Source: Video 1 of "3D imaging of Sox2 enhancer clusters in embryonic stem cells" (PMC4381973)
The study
The authors use lattice light-sheet microscopy and single-molecule tracking in live mouse D3 embryonic stem cells to map where Sox2 binds in the nucleus and how it moves.

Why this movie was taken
It is example raw data for the single-molecule imaging. Cells stably express HaloTag-Sox2 and GFP-HP1 (HP1 is a heterochromatin protein). The dye ligand JF549, at very low concentration, diffuses gradually into the cells and labels individual HaloTag-Sox2 molecules. No drug treatment is mentioned. Two greyscale panels sit side by side without labels; the left is probably GFP-HP1 and the right JF549-HaloTag-Sox2, but this is inferred. The light sheet was stepped in z by 200 nm, so successive frames are probably successive depths rather than time points; this is not stated outright. The right image area sits at a different horizontal position in the first and last frames, so sideways shifts may come from the scan or display. No clock or scale bar is visible.

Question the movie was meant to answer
Where in the sample can single labelled Sox2 molecules be detected, and how much background does free dye give?

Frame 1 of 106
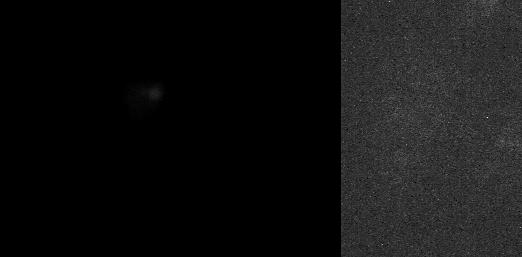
Mouse embryonic stem cells depend on Sox2, a transcription factor that helps keep them pluripotent by binding enhancers. In other work, most Sox2 molecules alternate between diffusing through the nucleus and binding DNA, with specific binding lasting seconds. HP1 binds methylated histone H3 and concentrates in chromocenters, the compact pericentromeric heterochromatin of mouse nuclei, so GFP-HP1 marks both the nucleus and its densest chromatin. Here the cells take up JF549 so sparsely that only a few HaloTag-Sox2 proteins should carry dye. A bound molecule holds its light in one spot, whereas free dye or fast-diffusing Sox2 smears into haze. The scan asks where such spots occur and how much unbound dye obscures them.

At this starting plane, probably the first depth of a z-series, the sheet seems only to graze one nucleus: the presumed GFP-HP1 panel holds a single dim patch with one brighter focus, perhaps the edge of a chromocenter or its out-of-focus light. The presumed Sox2 panel shows a grainy, nearly even background with a few weak hazy patches. Its isolated bright points are nearly pixel-sized, so they could be camera noise, and I would not call any of them Sox2 yet.

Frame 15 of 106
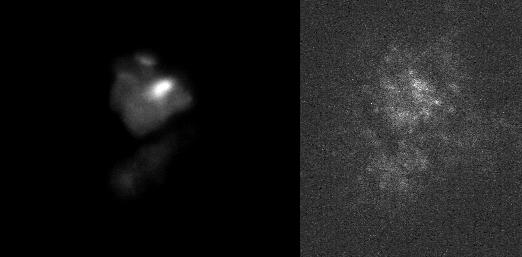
The sheet is probably moving about 2.8 µm deeper, from the edge of one nucleus into its body, so the brightening most likely reflects depth rather than HP1 accumulating. GFP-HP1 now fills a broad nucleoplasm with one intense elongated focus, which supports the earlier chromocenter reading: HP1 is enriched on compact heterochromatin, with a weaker pool elsewhere. A second, smaller focus appears at the nuclear edge, and a neighbouring nucleus emerges dimly from about frame 10.

In the presumed Sox2 panel, spots and haze appear from about frame 6 in two clusters, arranged like the two nuclei. Some spots span several pixels, and a few hold similar positions in frames 8 and 10, so they are better candidates for chromatin-bound Sox2 than the earlier specks. The haze is probably fast-diffusing Sox2, out-of-focus molecules and free dye. It precedes visible GFP-HP1 in the second cell, so some may be cytoplasmic dye, although weak GFP-HP1 could simply be hidden by the display scaling.

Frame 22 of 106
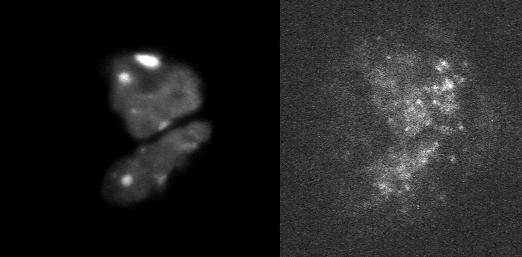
Each nucleus holds several chromocenters at different depths, and the sheet, probably about 1.4 µm deeper, is passing through them in turn. The large GFP-HP1 focus fades by frame 20 as the focus at the nuclear edge brightens and another sharpens nearby. A small edge focus peaks around frames 19-20, then fades. Such staggered changes fit depth better than HP1 redistributing. The "smaller" edge focus at frame 15 was probably just the fringe of this large one. The neighbouring nucleus is now well resolved, and dim areas within both nuclei may be nucleoli, which contain little HP1.

The presumed Sox2 spots become sharper and more numerous, especially along one flank of the upper nucleus. One bright spot stays put from frame 19 to 22, as expected for a chromatin-bound molecule, though several labelled molecules or dye trapped near the nuclear edge could look alike. The Sox2 signal now fills the same two nuclear outlines as GFP-HP1, so the panels line up well, and the lack of spots gathered on the brightest HP1 focus is probably real. Haze still partly fills both nuclei.

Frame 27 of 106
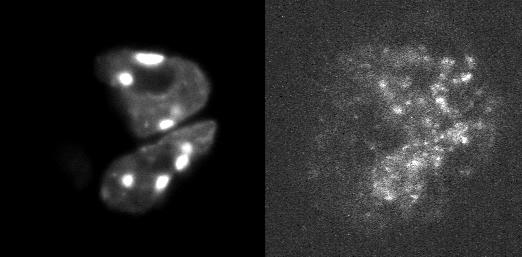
The sheet, probably about 1 µm deeper, now cuts the nuclei where heterochromatin surrounds what is almost certainly a nucleolus. In the upper nucleus the GFP-HP1-poor area darkens into a rounded void, with the large chromocenter against its outer side and another nearby, which strengthens the earlier nucleolus reading. In other work, mouse chromocenters often sit against nucleoli or the nuclear envelope. The neighbouring nucleus shows more chromocenters along its far flank: a diffuse patch at frame 24 sharpens into one focus, then two touching foci by frame 27. Steady chromocenters coming into focus explain this better than HP1 assembling. A third nucleus barely appears beside them.

The presumed Sox2 spots now extend to the narrow tip of the lower nucleus, and at frame 25 a dark gap separates the two clusters much as it does the nuclei, which supports mainly nuclear signal. A sparse area in the upper nucleus may be the nucleolus. Many spots change between planes, so I cannot separate unbinding or bleaching from leaving focus.

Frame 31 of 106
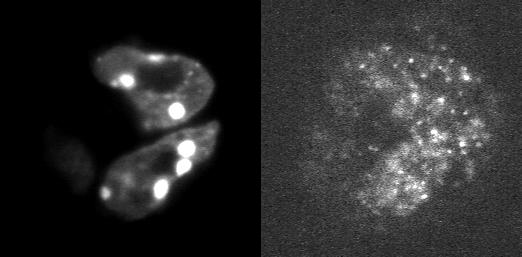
The nuclei still show steady heterochromatin at changing depth, now probably 0.8 µm further in. In the upper nucleus, the chromocenter on the nucleolus's outer side thins and the one facing the neighbour fades, while a third grows from a blur at frame 27 to a bright disc by frame 31. The lower nucleus also loses one focus and gains another at its far end. Several small GFP-HP1 puncta appear beside the upper nucleolus from about frame 29, probably minor heterochromatin patches. The lower nucleus's void sharpens against its paired chromocenters, probably another nucleolus.

The presumed Sox2 signal resolves into more discrete spots in the upper nucleus, but stays hazier in the lower one. One bright spot at the upper flank persists through all five planes, consistent with a chromatin-bound molecule, or several stacked in depth. A Sox2-poor notch matches the indented side between the nuclei, so the sparse area I tentatively called nucleolar may partly lie outside the nucleus.

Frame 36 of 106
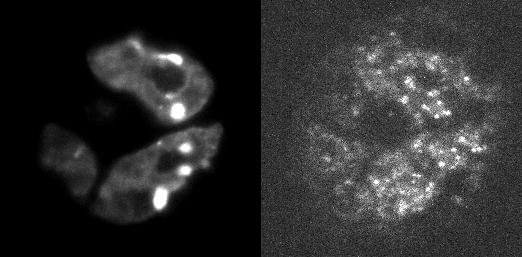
The cells still look static at these depths, and the sheet, probably about 1 µm deeper, is leaving some chromocenters and entering others. In the upper nucleus the chromocenter at the indentation dissolves into nucleoplasm by frame 36, while one on the nucleolus's outer rim replaces its thinning neighbour. A small focus on the opposite rim peaks and fades. The lower nucleus's touching pair shrinks apart, as two spheres would when cut past their middles. The third nucleus now shows clear nucleoplasm. From about frame 33 a much fainter GFP-HP1 patch appears in the space between the three, probably the cap of a fourth nucleus.

Sox2 spots follow this anatomy better: a faint cluster appears where the third nucleus should lie. The large dark area matches most of the space between nuclei, whereas smaller voids, one ring-like in the lower nucleus at frame 34, match the nucleoli. Sox2 is therefore probably sparse in nucleoli.

The upper-flank spot persists again. If it is the same one, it spans nearly 2 µm, which makes one bound molecule less likely than several stacked ones.

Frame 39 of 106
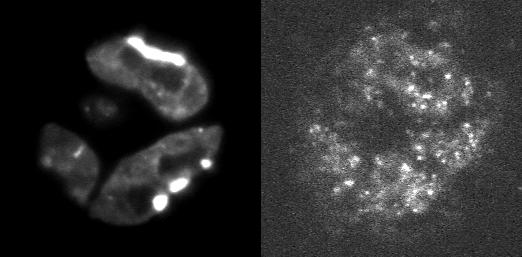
Heterochromatin in the upper nucleus turns out to be more connected than single planes suggested. Over probably 0.6 µm of depth, two separate GFP-HP1 foci on its outer side join into one continuous bar by frame 38, lying along the nuclear edge and flanking the large nucleolus and a second, smaller void, probably another nucleolus. They are therefore probably parts of one curved mass of clustered chromocenters, cut lengthwise here; fusion in progress would look similar but is less likely. The chromocenter facing the neighbour fades out. In the lower nucleus the nucleolar pair disappears, its void lengthens, and two peripheral chromocenters sharpen.

The fourth nucleus, so far only a faint patch, brightens and gains a small HP1 punctum. Its Sox2 counterpart still looks mostly dark, as expected if the sheet only grazes it.

Sox2 spots become clearer in the third nucleus. In the upper one they ring a dim hole at frames 37-38, supporting nucleolar exclusion.

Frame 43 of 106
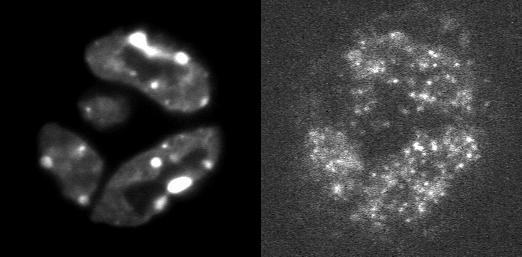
The heterochromatin keeps its fixed architecture as the sheet goes probably 0.8 µm deeper. In the upper nucleus, the GFP-HP1 bar narrows until a round focus at one end is nearly separate, which supports linked chromocenters cut lengthwise rather than fusion. The two voids now form one trough, so they are probably one lobed nucleolus, not two as I suggested. Chromocenters sharpen on its far rim and, from frame 41, along the lower nucleus's long nucleolus; others there fade.

The fourth nucleus widens and brightens. A faint group of Sox2 spots beside the upper cluster, distinct by frame 43, roughly matches its position, so part of what I assigned to the upper nucleus or called dark may be its Sox2. Near its margin, one small spot stays put through frames 40-42. That short depth range fits one immobile molecule, though trapped dye could look the same. By contrast, a broad patch in the lower nucleus swells at frame 40 and breaks up by 41, perhaps several molecules or defocused light. The third nucleus becomes hazier.

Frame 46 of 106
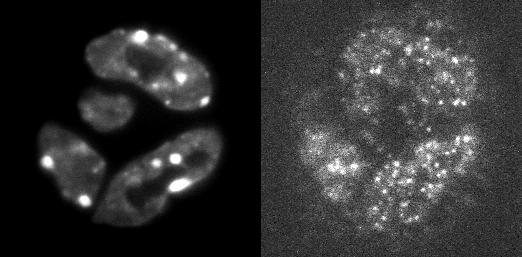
The nuclei keep their heterochromatin layout while the sheet moves probably 0.6 µm deeper. In the upper nucleus, the GFP-HP1 bar fades by frame 45, leaving a chromocenter at one end and small puncta along the nuclear edge. Meanwhile a diffuse patch beside the nucleolus condenses into a bright chromocenter by frame 46, most simply its body coming into focus. In the lower nucleus, a second disc likewise overtakes its neighbour. It lies between two separated dark lobes, perhaps one nucleolus constricted here or two nucleoli. The fourth nucleus widens and its punctum fades, so that patch was small.

Sox2 spots stand out better in the lower nucleus, and a pair in the upper and a cluster in the third hold position through frames 45-46, consistent with immobile molecules. A few faint spots now fall in the HP1-free gap. If the panels align, these are probably non-nuclear dye or labelled cytoplasmic protein, so a spot alone does not prove chromatin binding.

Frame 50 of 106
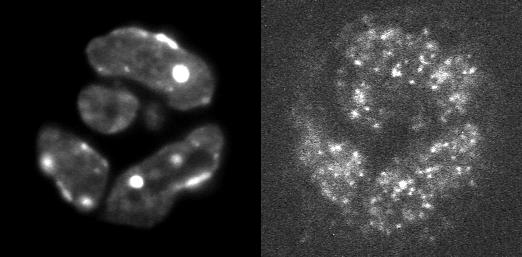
The cells keep the same nuclear architecture, and the sheet, probably 0.8 µm deeper, is leaving the nucleoli. In the upper nucleus, GFP-HP1-poor space gives way to nucleoplasm while the adjacent chromocenter swells into a large disc, consistent with its widest section. The lower nucleus loses one nucleolar lobe, which shrinks to a small hole before vanishing; the other persists. Its peripheral focus thins into a long strip, and a similar strip brightens on the upper nucleus's outer edge, suggesting heterochromatin flattened against the nuclear envelope.

The fourth nucleus shows a dim interior, perhaps a small nucleolus. Beside it, a faint body emerges from frame 48, probably a fifth nucleus or a lobe of the fourth.

Sox2 spots in the fourth nucleus become brighter and separate clearly from the upper group, strengthening that assignment. Some spots I called probably non-nuclear lie roughly where the fifth body appears, so they may instead be its Sox2. A bright spot in the lower nucleus persists through frames 49-50, too briefly in depth to establish binding.

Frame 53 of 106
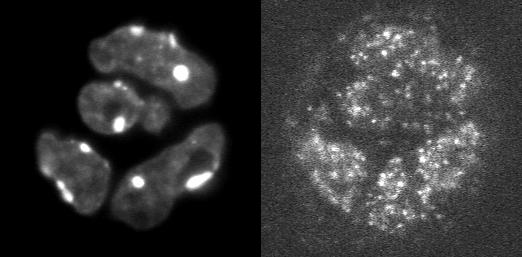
The nuclei show the same steady heterochromatin at changing depth, probably 0.6 µm further in. In the fourth nucleus, the dim interior deepens into a distinct hole while a diffuse GFP-HP1 patch sharpens into a bright chromocenter beside it, strengthening the nucleolus reading. The lower nucleus's remaining nucleolus widens, and the strip against it thickens into a rod. That strip was therefore probably the fringe of a larger chromocenter between nucleolus and envelope, rather than the thin sheet I suggested. Peripheral chromocenters also exchange in the third and upper nuclei.

The fifth body grows until it meets the fourth nucleus at a small point, so a lobe remains as plausible as a separate nucleus. Scattered Sox2 spots now occupy its approximate position.

One Sox2 spot in the upper nucleus persists through all four planes, consistent with an immobile molecule. Sox2 in the lower nucleus splits into two groups, with a strip between them at roughly half the signal of its flanks, although GFP-HP1 nucleoplasm runs across it without a break. The two panels overlay too closely for misalignment to explain this; sparse labelling or locally Sox2-poor chromatin could.

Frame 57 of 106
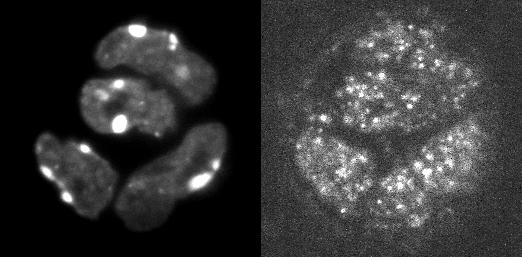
The fourth nucleus turns out to be lobed. Over probably 0.8 µm more depth, its narrow contact with the fifth body widens into continuous GFP-HP1 nucleoplasm by frame 57, so I correct my "fifth nucleus" option: this is one indented nucleus cut first through two lobes. Heterochromatin still looks static. The large chromocenter in the upper nucleus and the lower nucleus's inner one fade to blurs as the sheet leaves them, while peripheral ones broaden.

Sox2 spots now fill both lobes more fully, and the two groups in the lower nucleus join by frame 57. That gap was therefore local, about 1 µm deep. GFP-HP1 never showed a matching break, so a patch of Sox2-poor chromatin or uneven labelling is likelier than a fold.

One Sox2 spot on the fourth nucleus's lower margin holds position through all five planes, and another in its new lobe through frames 55-57, consistent with immobile molecules. However, a spot between the third and fourth nuclei persists equally well, probably trapped dye or cytoplasmic protein, so persistence alone cannot establish chromatin binding.

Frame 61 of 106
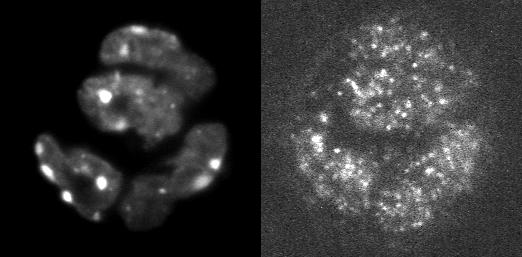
The nuclei still look fixed as the sheet moves probably 0.8 µm deeper. In the fourth nucleus, the large chromocenter on one nucleolar rim shrinks and dims while a diffuse patch on the other sharpens into a bright disc by frame 59; the nucleolus stays put between them, so separate bodies at different depths explain this better than HP1 moving across. The third nucleus loses an edge chromocenter and gains an inner one beside a darkening void. That void runs toward a notch by frame 61, so it may be an infolding as well as a nucleolus.

In the lower nucleus, a cleft deepens from frame 59 between its two parts, near the place where Sox2 had split. A fold therefore remains possible for that earlier gap, but Sox2 filled the spot again in between, so the two may be unrelated.

Sox2 spots thin along a strip roughly matching the third nucleus's void. The spot between the third and fourth nuclei stays bright through frame 61; if it is the same one, it now spans about 1.6 µm or more, which argues for a dye aggregate or several molecules. A short streak on the fourth nucleus's flank could be a moving molecule or merged neighbours.

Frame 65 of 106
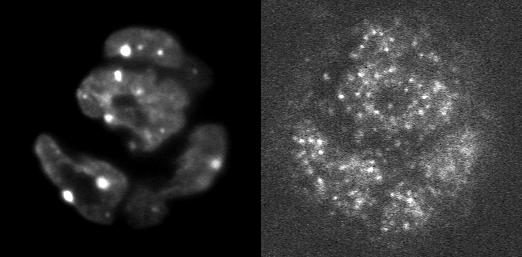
The heterochromatin still looks fixed while the sheet, probably 0.8 µm deeper, enters wider sections of the nucleoli. In the fourth nucleus the GFP-HP1-poor void enlarges. The bright chromocenter on its rim fades out by frame 65 as others sharpen at the indentation facing the upper nucleus and on the opposite margin, again best explained by depth. The upper nucleus trades its edge chromocenter for an inner disc with two small puncta. In the third nucleus the void lengthens but looks enclosed by nucleoplasm, favouring a nucleolus over the infolding I suggested.

Sox2 spots now ring a dark hole in the fourth nucleus that matches its nucleolus, the clearest evidence so far that Sox2 is sparse there. Sox2 in the lower nucleus separates again, and this time GFP-HP1 nucleoplasm narrows to a thin bridge at the same place, as a true cleft in the nucleus would produce.

The flank streak breaks into a row of spots by frame 62, favouring merged neighbours over a moving molecule. A spot beside it persists throughout, so it is immobile, but binding remains unproven. The spot between nuclei fades away from frame 62.

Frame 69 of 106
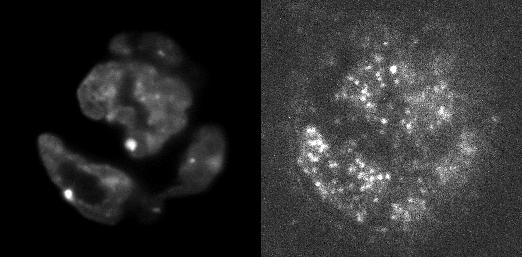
The nuclei keep their architecture while the sheet, probably 0.8 µm deeper, leaves the upper nucleus and recuts the fourth nucleus's nucleolus. The upper nucleus loses its large chromocenter and most of its GFP-HP1 nucleoplasm, and its Sox2 spots thin out too, as expected near a nuclear boundary. In the fourth nucleus, the compact void becomes a branching trough that reaches almost to the side facing the upper nucleus, as nucleoplasm fills part of its old area. It may be a lobed nucleolus, but a deep envelope fold is also possible. The two chromocenters on its margins fade while a blur at its lower tip sharpens into a bright disc, best explained by depth.

Sox2 spots in the fourth nucleus fall into two groups by frame 69, roughly flanking the trough; nucleolus or fold would both exclude Sox2. The third nucleus's spots skirt its long void. One bright Sox2 spot near the trough's upper end persists through frames 66-69, so it is immobile, though not necessarily one bound molecule.

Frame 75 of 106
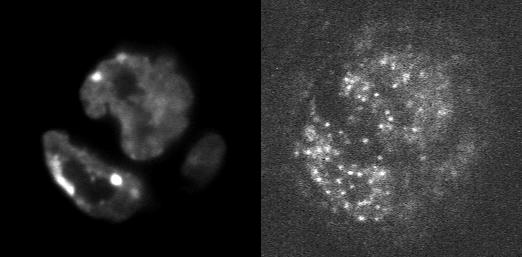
The cells still look static, and the sheet, probably 1.2 µm deeper, is leaving two of the four nuclei. The upper nucleus's last GFP-HP1 disappears by about frame 74. The lower nucleus loses its thin bridge and shrinks to a dim oval, with its Sox2 fading to haze. In the third nucleus, an inner chromocenter brightens from frame 71, while the outer focus lengthens into a bar by frame 75. Both border the long void, supporting a nucleolus wrapped in heterochromatin.

In the fourth nucleus, the tip chromocenter fades as two marginal ones appear from frame 74. The trough's upper part becomes a rounded hole enclosed by nucleoplasm, so a nucleolus is likelier there than the deep fold I suggested.

Sox2 spots in the third nucleus form a partial ring around a dim area, again suggesting nucleolar exclusion. The bright spot near the trough fades after frame 71. Another, beside the fourth nucleus's lower margin, stays put through frames 72-75, but it lies in the HP1-free cleft facing the third nucleus, among several other steady spots. These are probably dye or labelled protein in the cytoplasm, a clear case of immobile label that is not bound to chromatin.

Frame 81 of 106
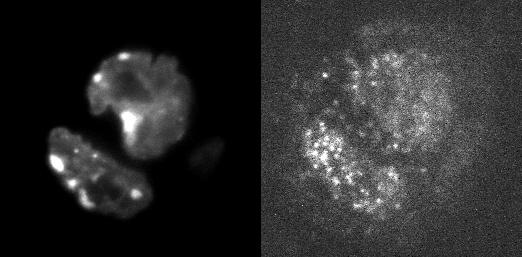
The nuclei still hold a fixed heterochromatin layout while the sheet goes probably 1.2 µm deeper. In the third nucleus, the GFP-HP1 bar along the outer edge separates into a row of foci, so it was probably neighbouring chromocenters cut together. The inner chromocenter fades as another at the far end sharpens. Nucleoplasm fills the void's upper part, leaving a rounder hole, which fits the sheet leaving one lobe of a nucleolus. In the fourth nucleus, a blur from about frame 77 grows into a large wedge between the persisting nucleolus and the indented edge, best explained as another chromocenter mass coming into focus. The lower nucleus almost vanishes.

Sox2 spots crowd the end of the third nucleus where nucleoplasm replaced the void, again supporting nucleolar exclusion. The fourth nucleus keeps discrete spots on the side near the third but turns hazy on the far side, while its overall Sox2 signal does not fall, so bleaching is unlikely. The far end of the lower nucleus blurred the same way earlier, so the sheet or focus probably worsens toward that flank; faster-moving Sox2 there is possible but not needed. Steady spots remain in the cleft between these nuclei, and a bright one outside the fourth nucleus persists through frames 79-81, so all are probably non-nuclear label.

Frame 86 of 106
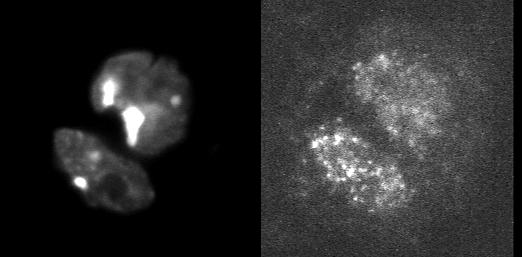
The nuclei still look fixed, and the sheet, probably 1 µm deeper, now separates the chromocenters along the third nucleus's edge. The largest fades by frame 84 and the strip at the other end vanishes by 86, while the middle one persists, supporting neighbouring bodies at different depths rather than one bar. Another condenses from a blur deeper inside, and the nucleolus rounds into a clear hole. In the fourth nucleus, two marginal foci fade as a blur beside the indentation becomes a bright bar by frame 86. The wedge sharpens too, so heterochromatin lines both sides of this indentation.

Sox2 spots stay discrete in the third nucleus, partly skirting a dim area at frame 84 that is less clear by 86. The far side of the fourth nucleus remains hazy although its Sox2 signal is undiminished and its GFP-HP1 is sharp. The haze still follows position across the field rather than cell identity, so a thicker sheet or slight defocus in the Sox2 channel fits better than bleaching; diffusing Sox2 or dense overlapping label may contribute. The bright non-nuclear spot persists through frame 84, joined by fainter ones strung outside the fourth nucleus, then disappears, consistent with trapped dye near the cell's edge.

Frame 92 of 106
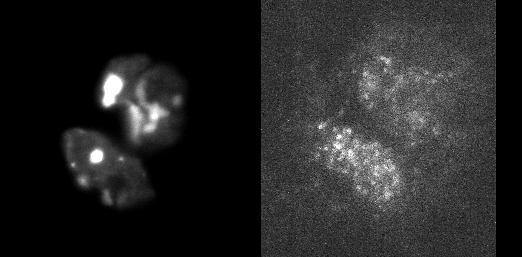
The fourth nucleus is splitting back into lobes as the sheet goes probably 1.2 µm deeper, and its heterochromatin still looks fixed. A narrow dark cleft lengthens inward from its outer edge, probably an envelope fold, while the void in the lobe beyond it becomes rounder, probably a nucleolus. GFP-HP1 draws a curved band along that void's rim from about frame 89, as expected for perinucleolar heterochromatin. The wedge fades as a neighbouring blur sharpens into a branched mass by frame 92; separate clusters at different depths explain this better than HP1 moving between them. In the third nucleus, the inner blur becomes a bright disc by frame 89, the edge focus fades, and small puncta appear.

Sox2 haze in the fourth nucleus thins, and a gap roughly matching the cleft divides its signal by frames 91-92. Fewer labelled molecules at this depth, or bleaching, could explain the dimming. The third nucleus keeps many spots, but they become more crowded and less distinct. A bright spot outside the nuclei at frame 90 lasts one plane, so its identity is unclear.

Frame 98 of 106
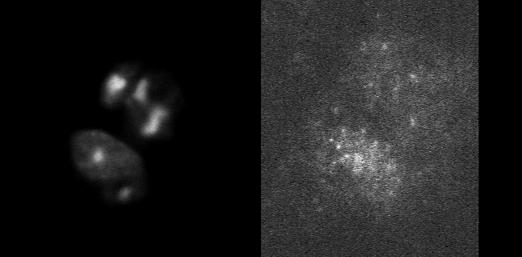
The sheet, probably 1.2 µm deeper, is leaving the fourth nucleus while the third still gives a broad section. In the fourth, GFP-HP1 nucleoplasm fades almost to background, leaving three chromocenters that outlast it. They probably lie near this end of the nucleus, though out-of-focus light from such bright bodies may contribute. The wedge disappears, and the branched mass simplifies to a bar. The curved band thickens into a compact triangular focus by frame 95, so it was probably a chromocenter's fringe rather than the perinucleolar rim I suggested. In the third nucleus, edge foci fade first, nucleoplasm replaces the nucleolar void, and the inner disc dims after frame 95. Its nucleoplasm stays visible, so depth explains this better than bleaching.

Sox2 haze in the fourth nucleus thins to a few isolated spots; one holds position through frames 97-98, too briefly to show binding. The third's Sox2 signal also dims, but its GFP-HP1 dims at least as much and its spots stay about as dense, so approaching the nucleus's edge explains this without bleaching. A close group of spots near one end persists through these planes, consistent with immobile molecules.

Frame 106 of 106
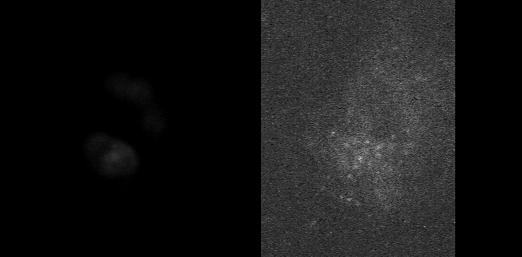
The sheet is probably leaving the last two nuclei over a final 1.6 µm, with no sign that their heterochromatin rearranges. The fourth nucleus's three chromocenters soften, dim and blur together by frame 105, as expected for out-of-focus light from bodies left behind. The third nucleus loses its inner disc by frame 101 and its end chromocenter by about 105, then shrinks to a dim oval with a diffuse brighter centre, probably its cap.

Sox2 spots in the fourth nucleus dissolve into haze by frame 102. In the third, Sox2 and GFP-HP1 fade together, which a shrinking cap explains without bleaching of either. A short line of spots holds position there through frames 102-105, and discrete points remain at 106. A small row near its lower end also persists, where GFP-HP1 is absent, so it is probably non-nuclear. Weak haze outlasts the fourth nucleus's GFP-HP1, probably free dye or cytoplasmic and out-of-focus label.

Across the scan, spots concentrate in nuclei and thin at nucleoli, but persistence between planes alone cannot prove Sox2 binding.

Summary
Embryonic stem cells use Sox2 to bind enhancers and stay pluripotent, while HP1 packs methylated chromatin into chromocenters. A dye-carrying Sox2 molecule makes a spot if it stays still and haze if it diffuses. This movie is probably a z-scan of about 21 µm: the Sox2 image area steps sideways by the same amount every frame, as in a corrected oblique stack. Its changes therefore most likely show depth, not cellular events, and no real times can be given. The sheet grazes one nucleus at frame 1. It then cuts a cluster of four nuclei, the fourth appearing faintly from about frame 33 and joining two lobes by frame 57. Chromocenters appear and vanish in turn, beside nucleoli or along nuclear edges, without clear rearrangement. Presumed Sox2 spots emerge from about frame 6, crowd the nuclei through the middle of the scan, and thin at nucleoli. The upper nucleus leaves by frame 74, the lower almost vanishes by 81, and the fourth fades around 98-105. At frame 106 a dim cap of the third nucleus remains, with a few Sox2 spots and haze.

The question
Partly answered. Candidate single Sox2 molecules are detectable mainly inside nuclei through most of the depth. Through the middle of the scan, spots are roughly six to ten times denser within the GFP-HP1 outlines than outside, and the two panels overlay closely. Where spots look sharp shifts across the field with depth: one flank is clear early (frames 19-25), the opposite flank late (66-80), even within one nucleus. That pattern follows position rather than cell, so it is probably optical. Background far from the cells is near the camera floor, but next to the nuclei it is about a third of the nuclear signal. Steady spots also occur outside nuclei, between the third and fourth (frames 54-61, 72-81) and beside the fourth (79-84), probably dye or cytoplasmic protein. The movie cannot measure free dye, because haze also contains diffusing Sox2 and out-of-focus light, and there is no HaloTag-free control. Most spots last only a few planes, about the depth expected of one blurred point. Without repeated images of one plane, it cannot show single-step bleaching or binding times.

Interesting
1. Sox2 is sparser where HP1-poor nucleoli lie (frames 37-38, 65, 75): signal there averages about a quarter to a third below matched nucleoplasm, and spots are about 20% rarer. In a densely labelled cell from the same study the drop is about 57%, and other work finds Sox2 excluded from nucleoli in embryonic stem cells [PMC7089971]. Nucleoli may offer few binding sites or admit little Sox2. Fairly sure of the depletion, unsure of its cause. Test with a nucleolar marker and Sox2 lacking its DNA-binding domain.

2. Sox2 spots do not avoid chromocenters: spot density there is about 8.5 per 1000 pixels, against 7.3 in matched nucleoplasm, and in the densely labelled cell Sox2 signal is equal in both. Sox2 may enter compact heterochromatin freely and bind only briefly, but leakage of the bright GFP signal or overlying light could hide a deficit. Low to moderate confidence. Test with GFP-HP1 cells lacking dye, then compare Sox2 binding times inside and outside chromocenters.

3. The fourth nucleus is deeply indented, and chromocenters line both sides of one indentation at frame 86. Heterochromatin may be tethered to the folded envelope, or crowding may shape the nucleus. The lobing is fairly certain, tethering is a guess. Test with lamin B1 labelling, isolated versus clustered cells, and lamin B receptor depletion.

